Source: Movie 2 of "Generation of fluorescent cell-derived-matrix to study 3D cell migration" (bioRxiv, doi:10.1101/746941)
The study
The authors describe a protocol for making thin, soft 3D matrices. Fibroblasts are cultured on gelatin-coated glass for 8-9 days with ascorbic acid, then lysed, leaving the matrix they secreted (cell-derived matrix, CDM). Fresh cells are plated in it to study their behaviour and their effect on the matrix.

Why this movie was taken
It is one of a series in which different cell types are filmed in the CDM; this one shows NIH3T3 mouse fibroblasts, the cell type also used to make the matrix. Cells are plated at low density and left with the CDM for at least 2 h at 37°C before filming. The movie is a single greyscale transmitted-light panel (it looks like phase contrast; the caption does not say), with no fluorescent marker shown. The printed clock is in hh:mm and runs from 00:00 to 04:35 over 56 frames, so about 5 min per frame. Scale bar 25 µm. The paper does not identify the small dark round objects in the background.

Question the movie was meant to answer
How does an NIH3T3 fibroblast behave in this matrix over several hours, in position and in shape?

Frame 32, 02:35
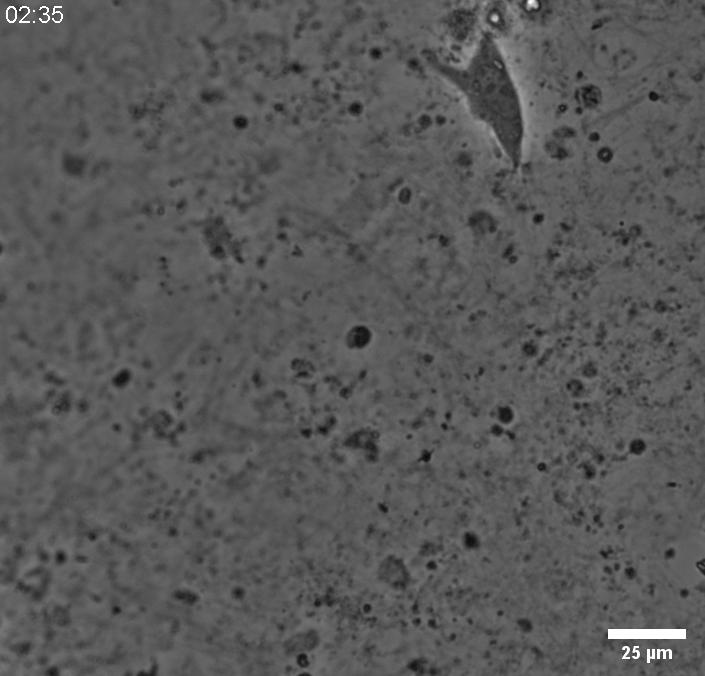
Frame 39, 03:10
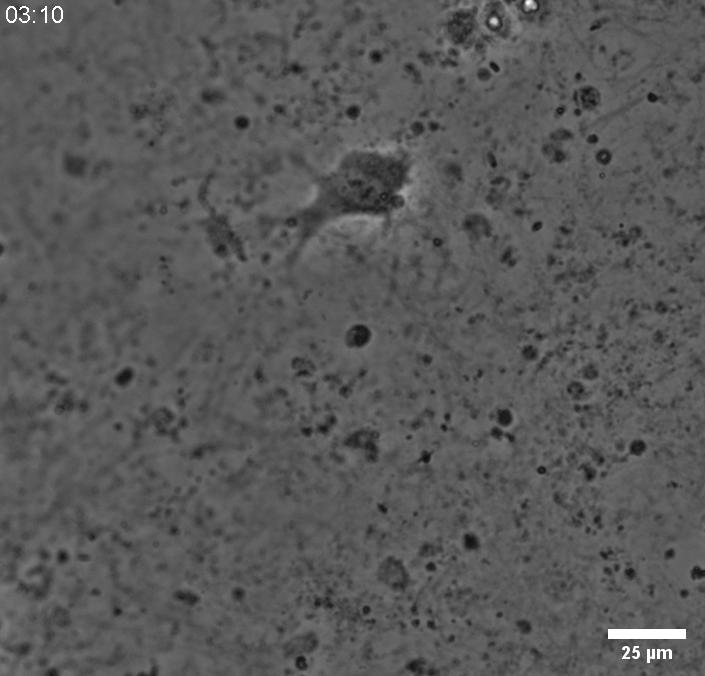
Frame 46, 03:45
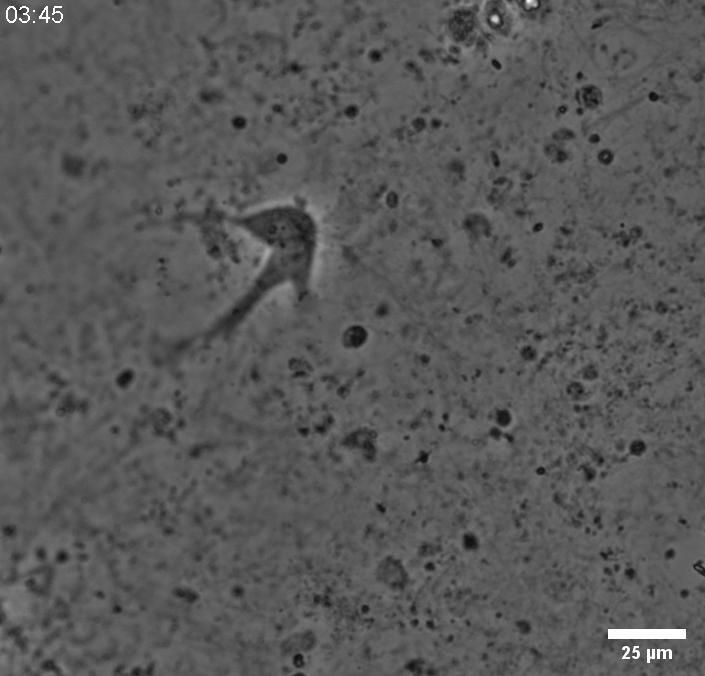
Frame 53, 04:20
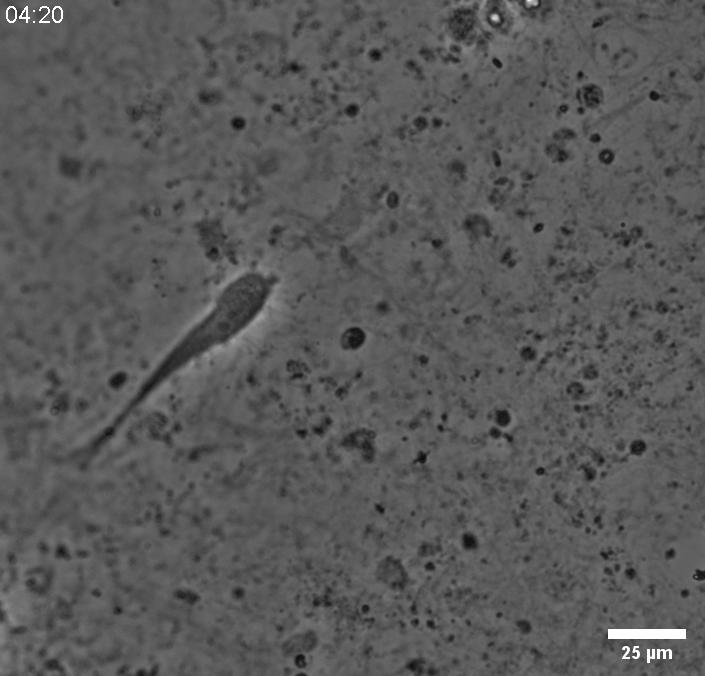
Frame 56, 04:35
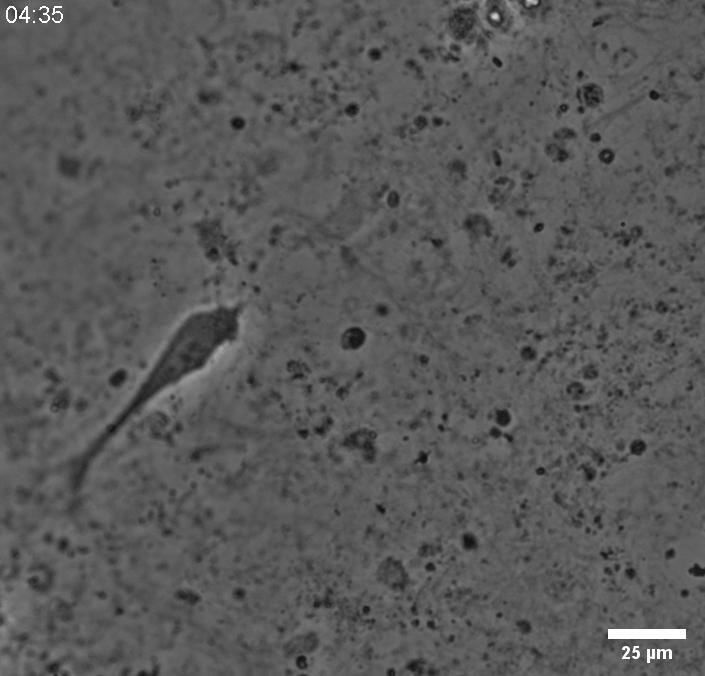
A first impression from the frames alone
Smooth grey patch with a wavy strand remains where the cell body had been. Seen: a faint, smooth, roughly triangular grey area bordered by a curved strand is visible behind the cell from about 03:45, clearer by 03:55-04:00, and persists to 04:35. The same ground showed no such patch at 02:10-02:50, before the cell crossed it. The notes mention only hair-fine retraction fibres and small knobs. Inference: it could be matrix bunched or wrinkled by traction and left slack after release, matrix newly deposited or bundled by the cell, or a thin membrane footprint torn off during rear detachment. It stays for about 50 min after the rear has left, so it is not simply the cell's halo. It may be a local, cell-made change in the matrix, which bears directly on the study's interest in cell effects on CDM.

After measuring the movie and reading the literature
Grey patch was there before the cell
The smooth grey patch and strand seen behind this one fibroblast were already in the matrix before the cell arrived; the ground around them was only dragged a few micrometres while the strand changed shape.

What could not be tested comes first: this is one patch in one unlabelled movie, with no z-stack, no matrix or membrane label, and no release of cell force. So neither the patch's composition nor the permanence of any change can be decided. What can be tested is whether the patch was there before the cell, and it was.

A migrating fibroblast can leave membrane fibres, secreted matrix or lasting deformation. The first reader saw a smooth grey patch with a wavy strand behind the cell and judged the ground empty before. The patch is real in the late frames. But enlarged views show the same lobed grey area, in the same place relative to the oval body and small dots, in 6 of 6 pre-arrival frames viewed, from frame 1. The strand is there too, straighter, and can be made out in the paper's own Figure 4a at 0 min.

I aligned frames on local landmarks, masked the landmark dots, and compared with the late appearance. Patch and strand each exceeded the 99% level of random placements in 34 of 34 pre-arrival frames. With three landmarks only, the counts were 33 and 30 of 34. The match is loose in the first 21 frames (0.37-0.63) and better just before arrival (0.58-0.66). The patch was as dark before the cell crossed as after it left, although contrast alone is not distinctive in this texture. The reader's own refutation test is met.

Two things made it look new. It was faint in frames 12-19 and clearer by frame 27, with the cell elsewhere; I infer a slow focus or strain change. And the ground moved about 2-4 um towards the cell between frames 30 and 56, returning about 1 um from 48 to 56. Traction by the nearby cell is the likely cause, inferred from the direction of the vectors. The strand's late bend fits matrix still under load. A permanent bend is not excluded; in collagen gels, bundles pulled by cells do persist after force release (PMC5635002).

No new patch is seen by eye in 5 of 5 other movies sampled, but only Movies 4 and 6 show vacated ground well enough to judge; three are not testable.

The source paper states that no matrix modification due to cell passage was detected, and shows matrix displacement in Figures 6 and 7. Our result agrees. The finding is a pre-existing feature mistaken for a trace of the cell.

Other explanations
(1) Membrane footprint left by the cell: against, the pattern precedes the cell and is no darker afterwards; about 2%. (2) New matrix deposited by the cell: against, same measurements; about 1%. Neither can be tested directly without a label, so a thin added layer below detection stays possible. (3) Lasting bunching or wrinkling: for, the strand changes shape and a 2-4 um displacement remains at the end; against permanence, the cell is still attached, vectors point to it and the ground is returning. It cannot create the patch. Chance that some bend is permanent about 10%, not testable here. (4) Halo artefact: against, present in frames far from the cell.

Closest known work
Source preprint 10.1101/746941 (opened): same assay; reports matrix displacement and no modification by passage; it does not track this spot. PMC5635002 (opened at passages): cell pairs in collagen gel leave bundles that persist after cytochalasin D; here there is no force release, one cell and a CDM, so permanence is not shown. PMC9786993 (abstract only): retraction fibres and migrasomes left by cells; differs because this patch precedes the cell. Nothing is left as new.

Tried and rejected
Whole-field phase correlation gave different shifts by region; replaced by local landmarks. Contrast against random placements was not decisive. First correlation included landmark dots; repeated without them and it fell from about 0.76 to 0.61 but stayed above random. One landmark (dot365) tracks poorly late (0.57-0.71) and the twin dots are unreliable (0.18-0.70 after arrival); dropping dot365 raised the patch match in frames 22-34 to 0.67-0.72 but lowered the strand match. Two dark particles near (394,226) and (383,310) px are clear late and not obvious early: debris, focus or something shed; not pursued.

